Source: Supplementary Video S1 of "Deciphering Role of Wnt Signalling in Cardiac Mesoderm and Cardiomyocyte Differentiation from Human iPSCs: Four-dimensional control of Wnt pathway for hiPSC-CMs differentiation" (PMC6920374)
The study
The authors put human induced pluripotent stem cells through a cardiomyocyte differentiation protocol, varying the dose and timing of Wnt pathway activation (with the GSK3β inhibitor CHIR99021, "CHIR") before blocking Wnt with IWR1, and compare the resulting cultures.

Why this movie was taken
It shows the living culture from one dosing condition, Gi(10/0): 10 µM CHIR for 24 hours, no CHIR for the next 48 hours, then 10 µM IWR1 from day 3. It is paired with a movie of a culture given a low maintenance dose of CHIR (2 µM). The cells are a monolayer in a Matrigel-coated well, seen in one field by transmitted light; there is no fluorescent marker, so colours and bright edges are optical. The exact cell line (probably cardiac-fibroblast-derived iPSCs), day of filming, magnification, scale and frame interval are not stated. There are 50 frames and no printed clock.

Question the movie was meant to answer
Does the cell layer show any spontaneous movement under this condition, and if so, where, how much and how regularly?

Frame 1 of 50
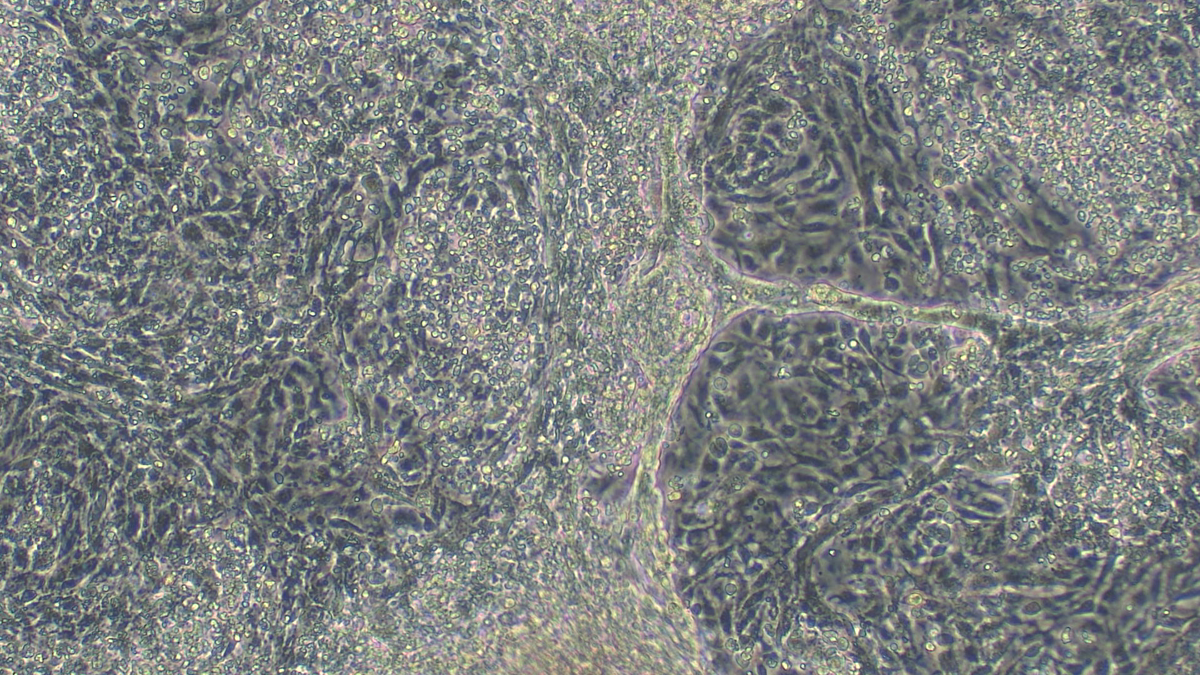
The culture has sorted itself into tissue of uneven thickness. Dense, multilayered sheets and cord-like ridges crowded with small refractile cells border thinner islands, where flattened, elongated cells lie in a swirling single layer. A branching cord meets at a junction between two such islands, and its smooth, sharply bounded edges suggest tissue pulled taut by its own cells, though a still frame cannot show tension.

In this kind of protocol, CHIR blocks GSK3β, so β-catenin accumulates and pushes pluripotent cells toward mesoderm. IWR1 later stabilises Axin, lowering Wnt signalling so that cardiac mesoderm can become cardiomyocytes. Here cells had one 24-hour CHIR pulse and no maintenance dose before IWR1, and the question is whether that produced working muscle.

If it did, spontaneous action potentials would let calcium into the cells, sarcomeres would shorten, and gap junctions would spread the beat through connected cells. The dense cords and sheets are the likelier sites of beating, and the thin islands may be largely non-muscle stromal or epithelial-like cells, but without a marker shape cannot settle identity. The scattered round bright bodies are probably loosely attached or dying cells. Whether anything contracts must come from later frames; this one gives only the resting layout, or an unknown phase of a beat.

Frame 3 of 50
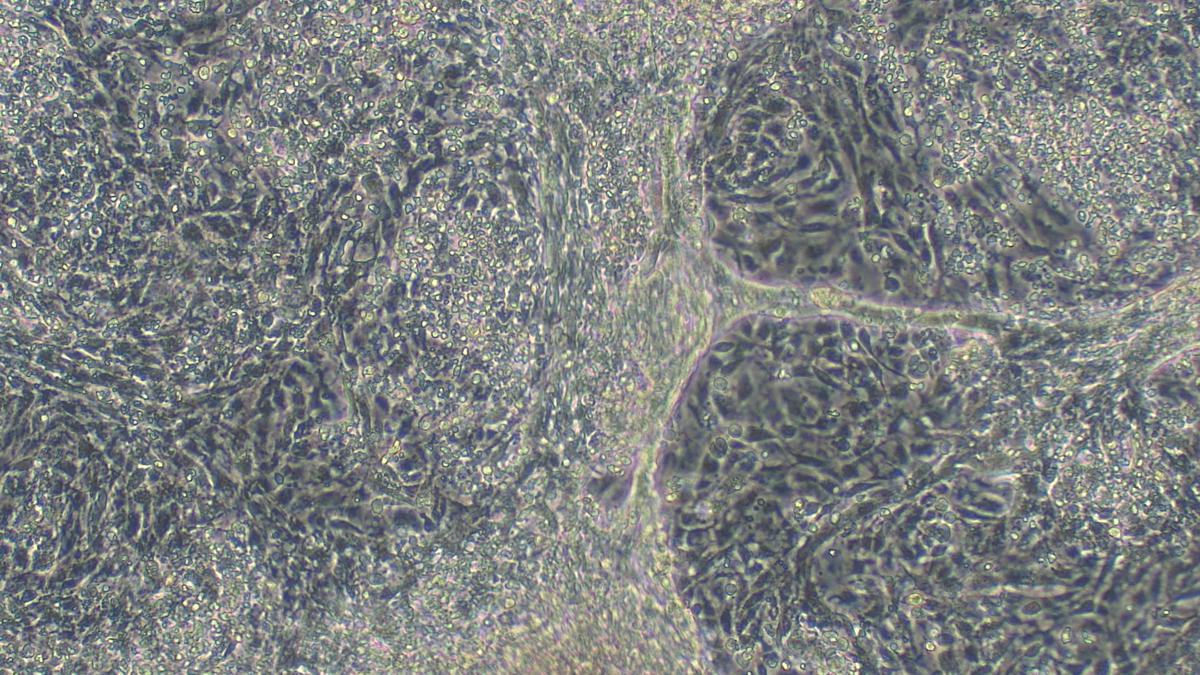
The dense tissue has begun to deform while the thin islands stay nearly still, so this is probably the start of a contraction. The ridge along the lower island and the cord's far end are already shifting and smeared by frame 2, while the cord junction has barely moved. By frame 3 the junction's packed tissue goes from granular to streaked along the ridge, and the horizontal cord shifts toward the lower island by about a fifth of a rounded cell's diameter. Cells inside that island keep their positions, which argues against stage drift or a shake of the whole dish, though a local change in the ridge's height, and so its focus, could add to the streaking.

In beating cardiomyocytes, an action potential lets calcium in, triggers further release from internal stores and shortens sarcomeres within a fraction of a second. Something similar could be pulling the ridge and cord here, with the lower ridge leading. A single shift does not make a beat, however; the tissue must relax back and repeat.

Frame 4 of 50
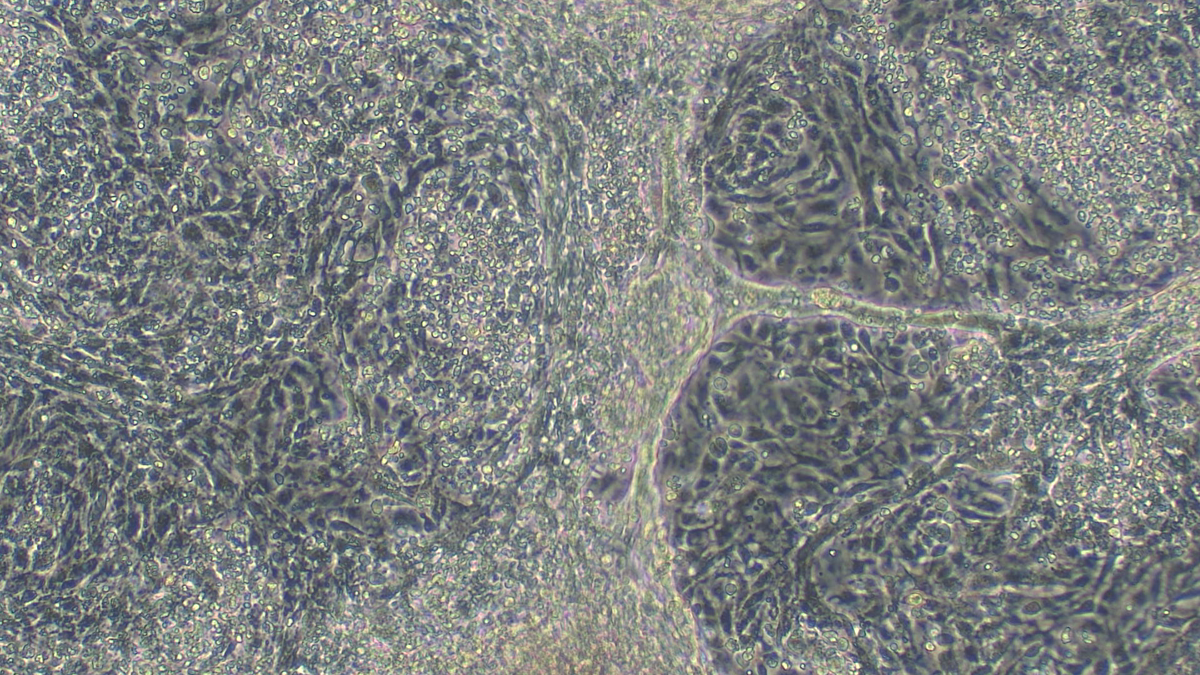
The ridge is now visibly shortening: its two ends approach each other, the clearest sign so far of muscle pulling. The cord junction and the cord with its granular clump travel farther toward the lower island, while the lower ridge, which had been moving away from the junction, reverses and moves toward it. The tissue between them shortens by about a third of a rounded cell's diameter in this one step. Along the lower island the smooth edge of the ridge takes on a slight kink and a rounded cell at the border is more exposed, while flattened cells within the island keep their places.

Opposed movement of two ends is what sarcomere shortening would produce in a coupled sheet, and neither drift nor a passive tug from one side explains it easily. The thin island probably holds to the Matrigel beneath. The junction is still partly streaked, so it may not have stopped; whether this is peak shortening needs the next frames.

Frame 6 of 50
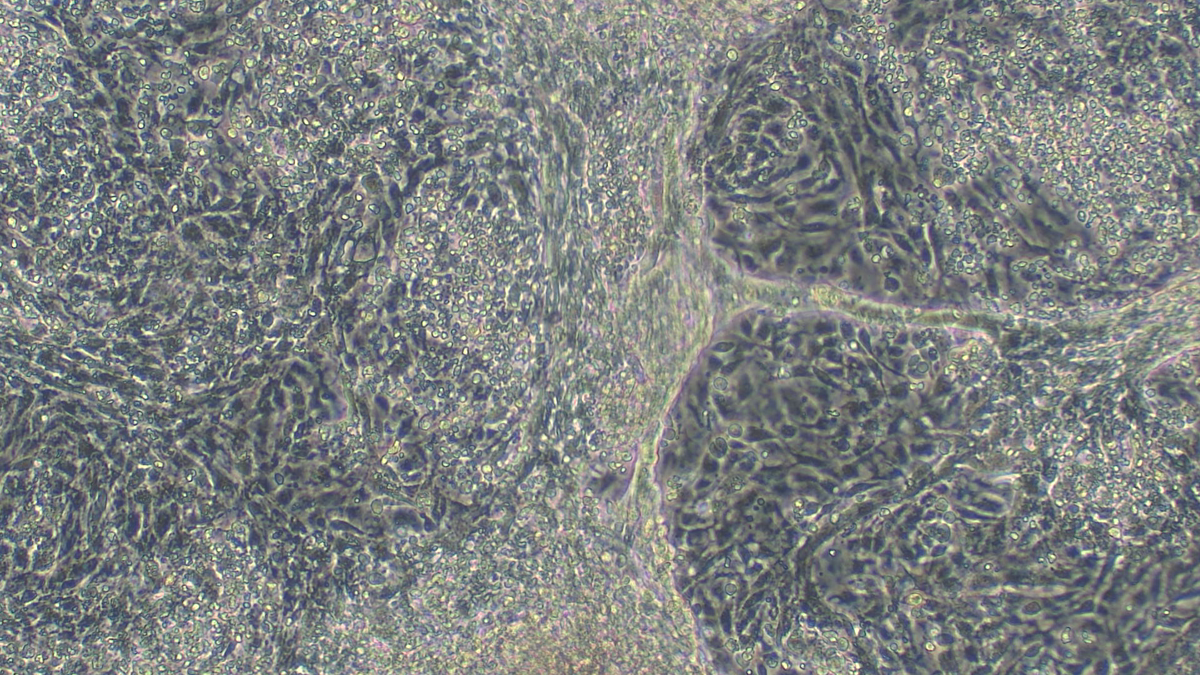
The shortened tissue is letting go: the cord and its junction go back toward the upper island by about a third of a rounded cell's diameter, which returns them close to their places at frame 1. Flattened cells in both islands hold still. The packed ridge at the junction blurs into streaks along its length, strongly at both frames 5 and 6, as expected of fast movement rather than cells being stretched into line. Frame 4 was therefore probably a brief turning point between two strokes.

The lower ridge does not go back to where it started. It keeps shifting toward the junction while its distance from the junction lengthens again, so the ridge is partly being carried along as a whole.

If these are cardiomyocytes, calcium is probably being pumped back into stores and out of the cells, letting sarcomeres lengthen and the stretched cord and matrix spring back. A second pull from tissue near the upper island could also be contributing. The back-and-forth makes drift less likely, but rhythm remains unproven.

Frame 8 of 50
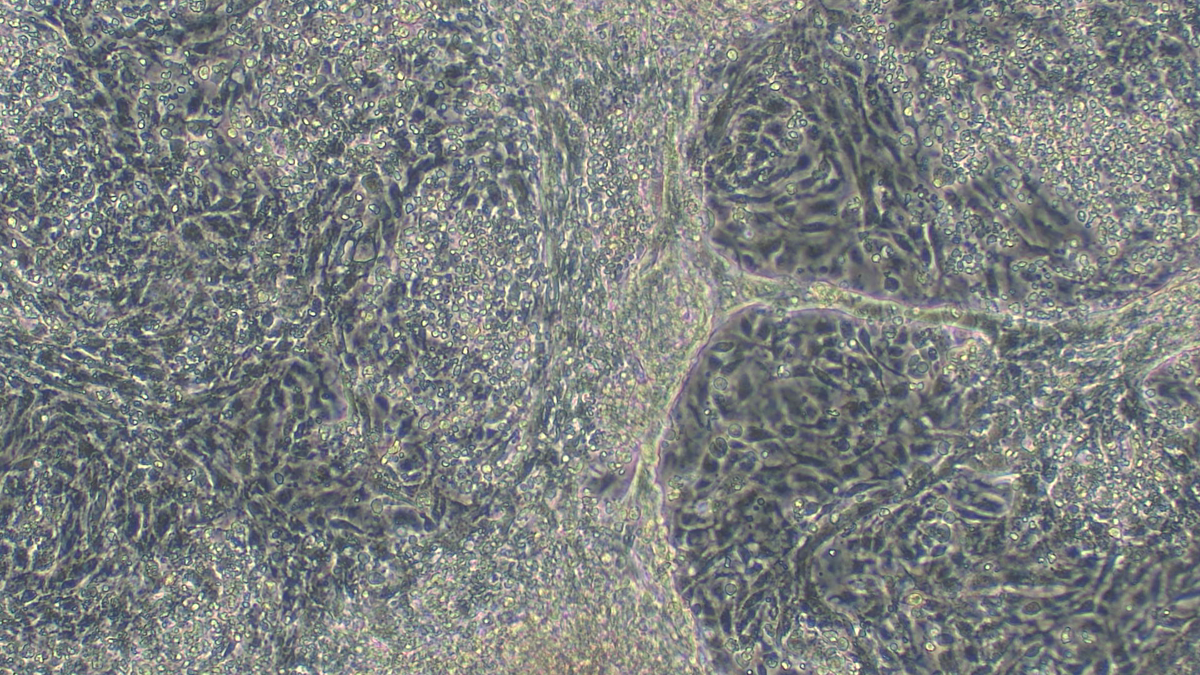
The ridge and cord do not stop at their starting position but swing past it, toward the upper island, before slowing. The cord's clump ends beyond its frame 1 place by about a seventh of a rounded cell's diameter, and the junction by about a quarter. The lower ridge has meanwhile begun to return, and the junction partly regains its granular texture as it slows. Flattened cells inside the islands again hold their places.

A soft, heavily damped tissue relaxing passively should creep back to rest and stay there, so the overshoot suggests another pull. The ridge above the junction is now slightly shorter than at frame 1, so muscle there is probably contracting later, or holding tension longer, than the lower ridge. In iPSC-cardiomyocyte sheets on rigid surfaces, neighbouring regions often contract and stretch one another in several phases within one beat, despite uniform action potentials (PMC9299844). This fits that pattern, though without calcium or sarcomere labels active and passive shortening cannot be told apart.

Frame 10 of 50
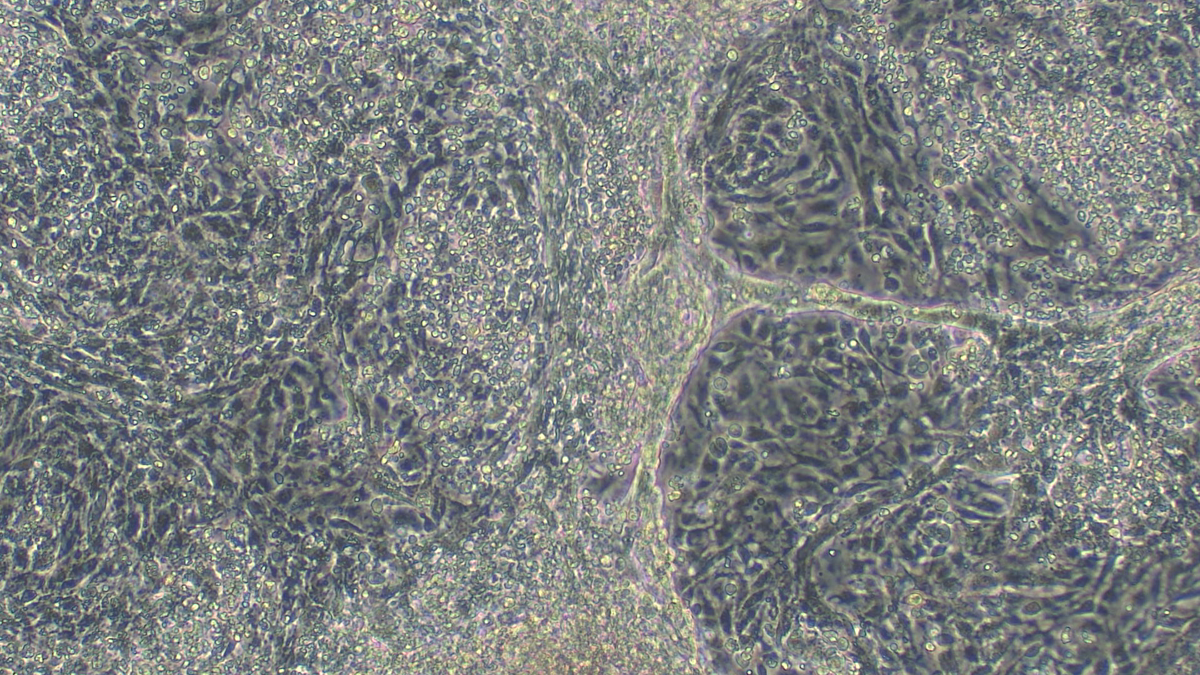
The dense tissue is still settling after its swing past rest, now slowly. The junction and the cord creep back toward the lower island, recovering about half of the overshoot, and the top of the ridge and the lower ridge also drift back. The junction keeps its granular texture and fairly crisp margin, without the streaking of the fast strokes, and the flattened cells of both islands stay put.

A fast stroke followed by a slowing return is what cardiomyocytes would show as the last regions relax. The likely cause is that calcium is falling and cross-bridges are detaching near the upper island, so the strained ridge and matrix equalise their lengths. That makes frame 4 the probable peak of the lower ridge's pull and frame 8 the extreme of the opposite one, with diastole not quite reached. This is inference; only a similar stroke after a pause would show that the movement repeats.

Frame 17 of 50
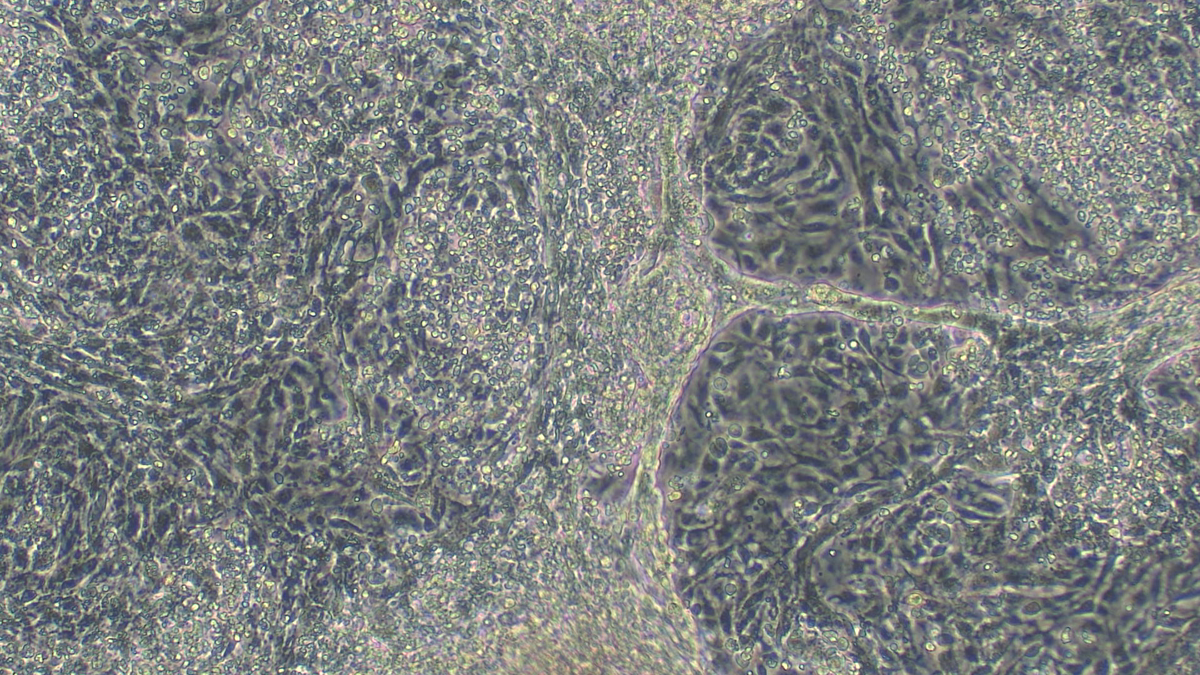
The dense tissue finishes settling and then rests, the first true quiet period. The cord and junction creep back until about frame 13 and then hold their places through frame 16, as sharp and granular as the still flattened cells of both islands. At frame 17 the cord is still in place, but the lower ridge begins to smear and shift slightly, so a new stroke may be starting there.

The preceding movement therefore took more than ten frames, mostly in its slow return, and complete rest lasted only a few. A pause with every part back in place fits diastole better than held shortening, and argues against steady drift or slow migratory creep as the cause of the earlier motion.

In iPSC-derived cardiomyocytes generally, membrane current and calcium leaking from internal stores slowly bring pacemaker-like cells back to threshold during such a pause. That could have been happening unseen here. If the tissue is beating, its cycle is about 15 frames, but one more full stroke is needed to show it.

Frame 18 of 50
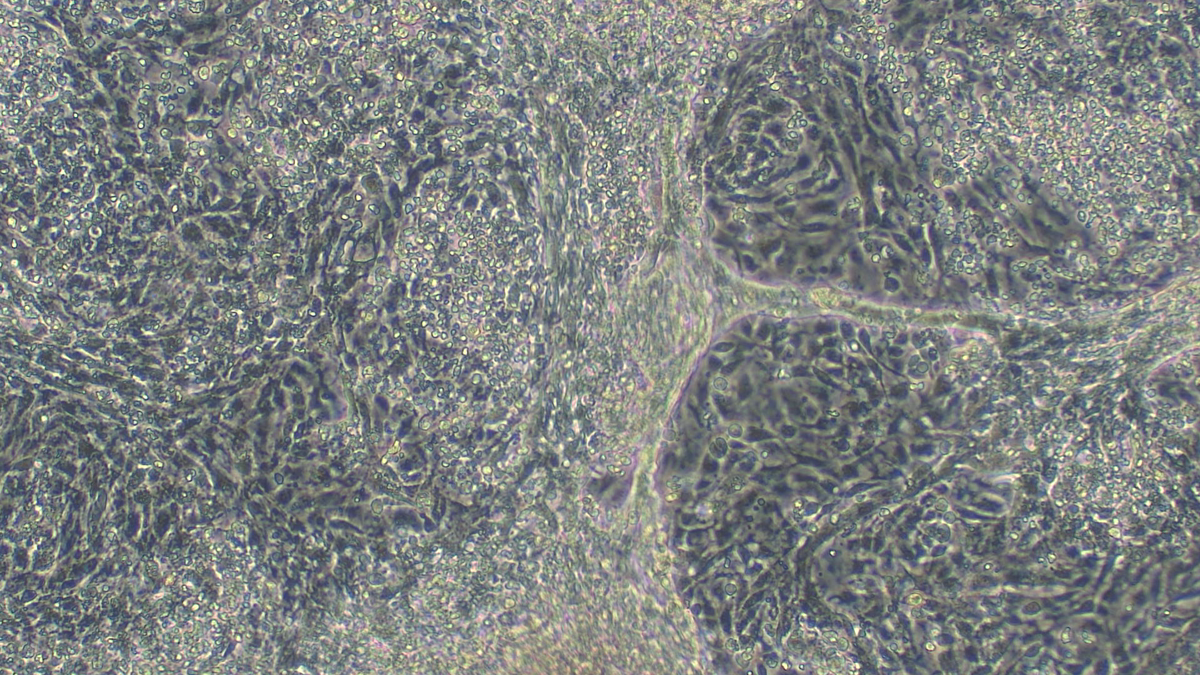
The dense tissue has contracted again after its pause, repeating the stroke seen at frames 2 to 3. Within this one frame step the horizontal cord and its granular clump move toward the lower island, the same direction as before, while the packed ridge at the junction blurs into streaks along its length. The ridge also uncovers a rounded cell along the lower island's border, as at frame 4. Flattened cells inside the island stay put.

A quick stroke after rest, with matching direction and place, makes an isolated twitch or drift unlikely and fits spontaneously beating cardiomyocytes. The strip beside the ridge, the cord's far end and the patch below it move in the same step, and so does a dense patch on the opposite side of the ridge from the islands, so activation probably spreads through gap junctions faster than these frames resolve, although passive pulling could contribute.

The lower ridge was already stirring at frame 17, and the two onsets are about 15 to 16 frames apart; a regular rhythm would put the next near frame 33.

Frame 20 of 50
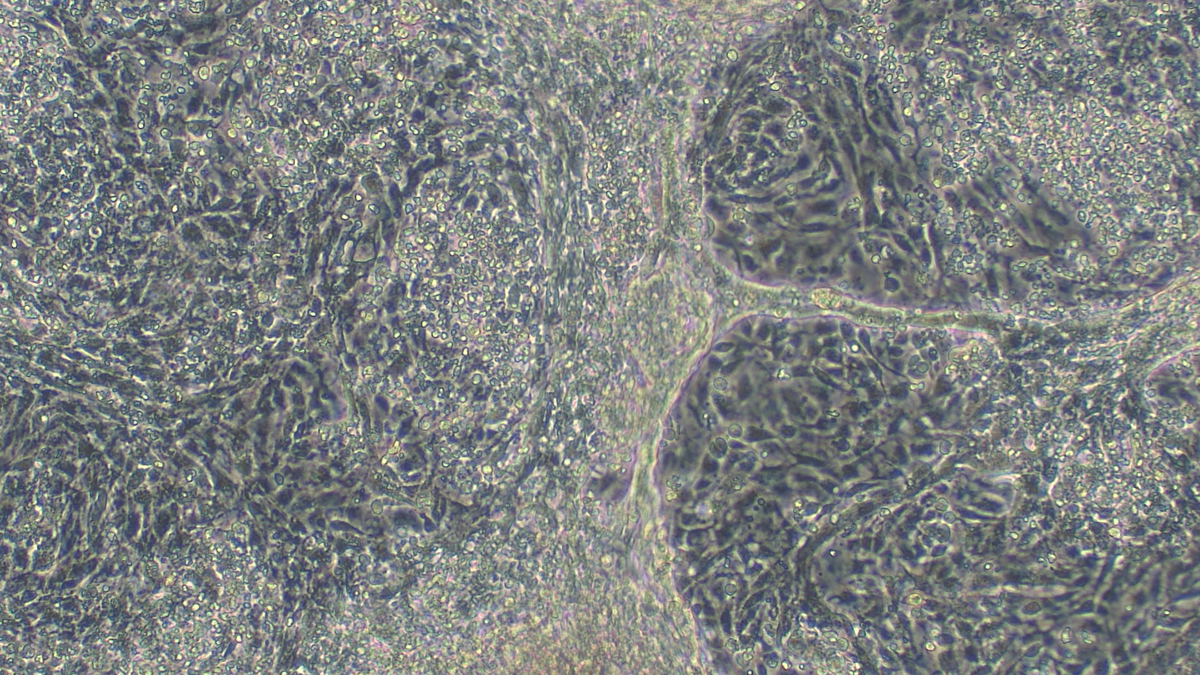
The dense tissue has reached the peak of its second contraction, with the ridge shortened between two ends that have moved toward each other. The cord and its clump advance toward the lower island until about frame 19, with almost no movement from there to frame 20. Over the same frames the lower ridge reverses and moves toward the junction. The distance between lower ridge and junction shrinks by more than a third of a rounded cell's diameter, while the ridge above the junction is pulled longer. The rounded cell on the lower island's border stays exposed and the island's flattened cells remain in place.

This is the arrangement seen at frame 4, so the second event is following the first in sequence as well as in direction. In cardiomyocytes, force levels off as calcium release ends and reuptake catches up, so the sheet briefly holds its shortened shape. The lengthened ridge above the junction is either non-muscle or weaker or later-contracting muscle. If the pattern holds, a reverse stroke should follow within a few frames.

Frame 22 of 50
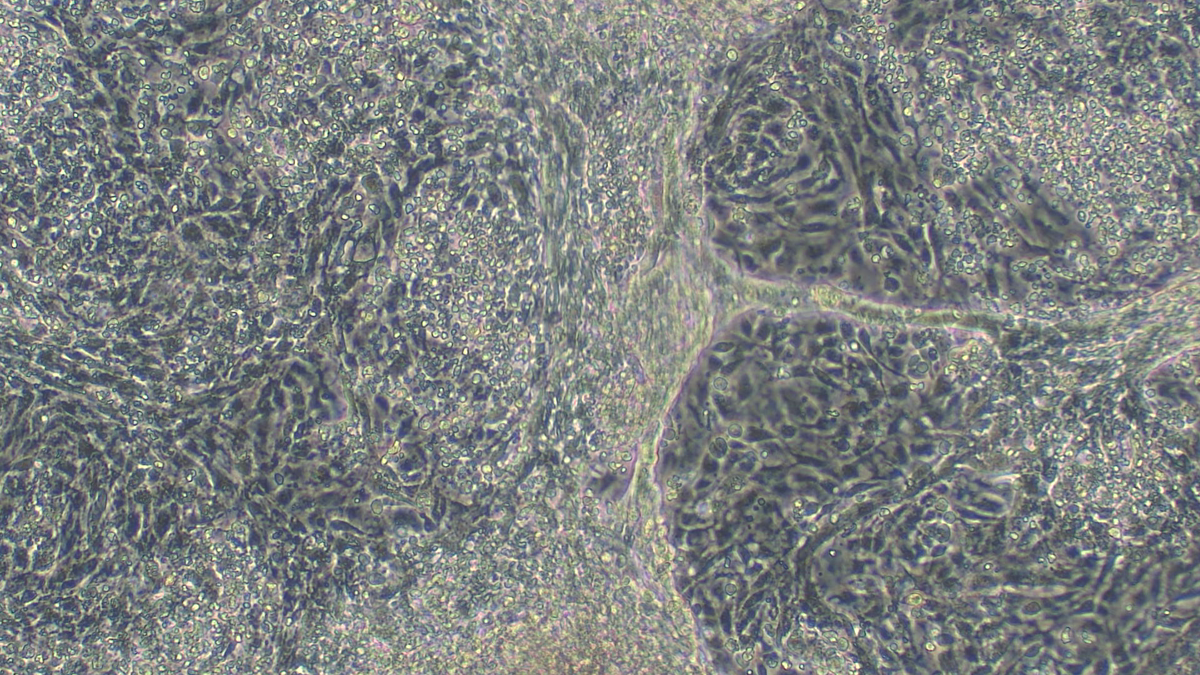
The dense tissue is making its return stroke, so the second event is following the first through contraction, brief hold and reversal. The cord and junction travel most or all of the way back toward their resting places, and the packed ridge at the junction is strongly streaked at both frames 21 and 22. Flattened cells in both islands hold still. The reversal comes about three frames after onset, as in the first event, so the duration of shortening seems reproducible.

In cardiomyocytes generally, that duration is set largely by the action potential and by how fast SERCA and the sodium–calcium exchanger clear calcium. Sarcomeres in the lower ridge are probably lengthening here as strained matrix and neighbouring cells pull back.

The return is not simultaneous everywhere: the lower ridge reversed earlier than the junction, and by frame 22 it lies displaced toward the junction rather than at its resting place. Unequal timing of relaxation, or of a second pull from nearer the upper island, could produce this.

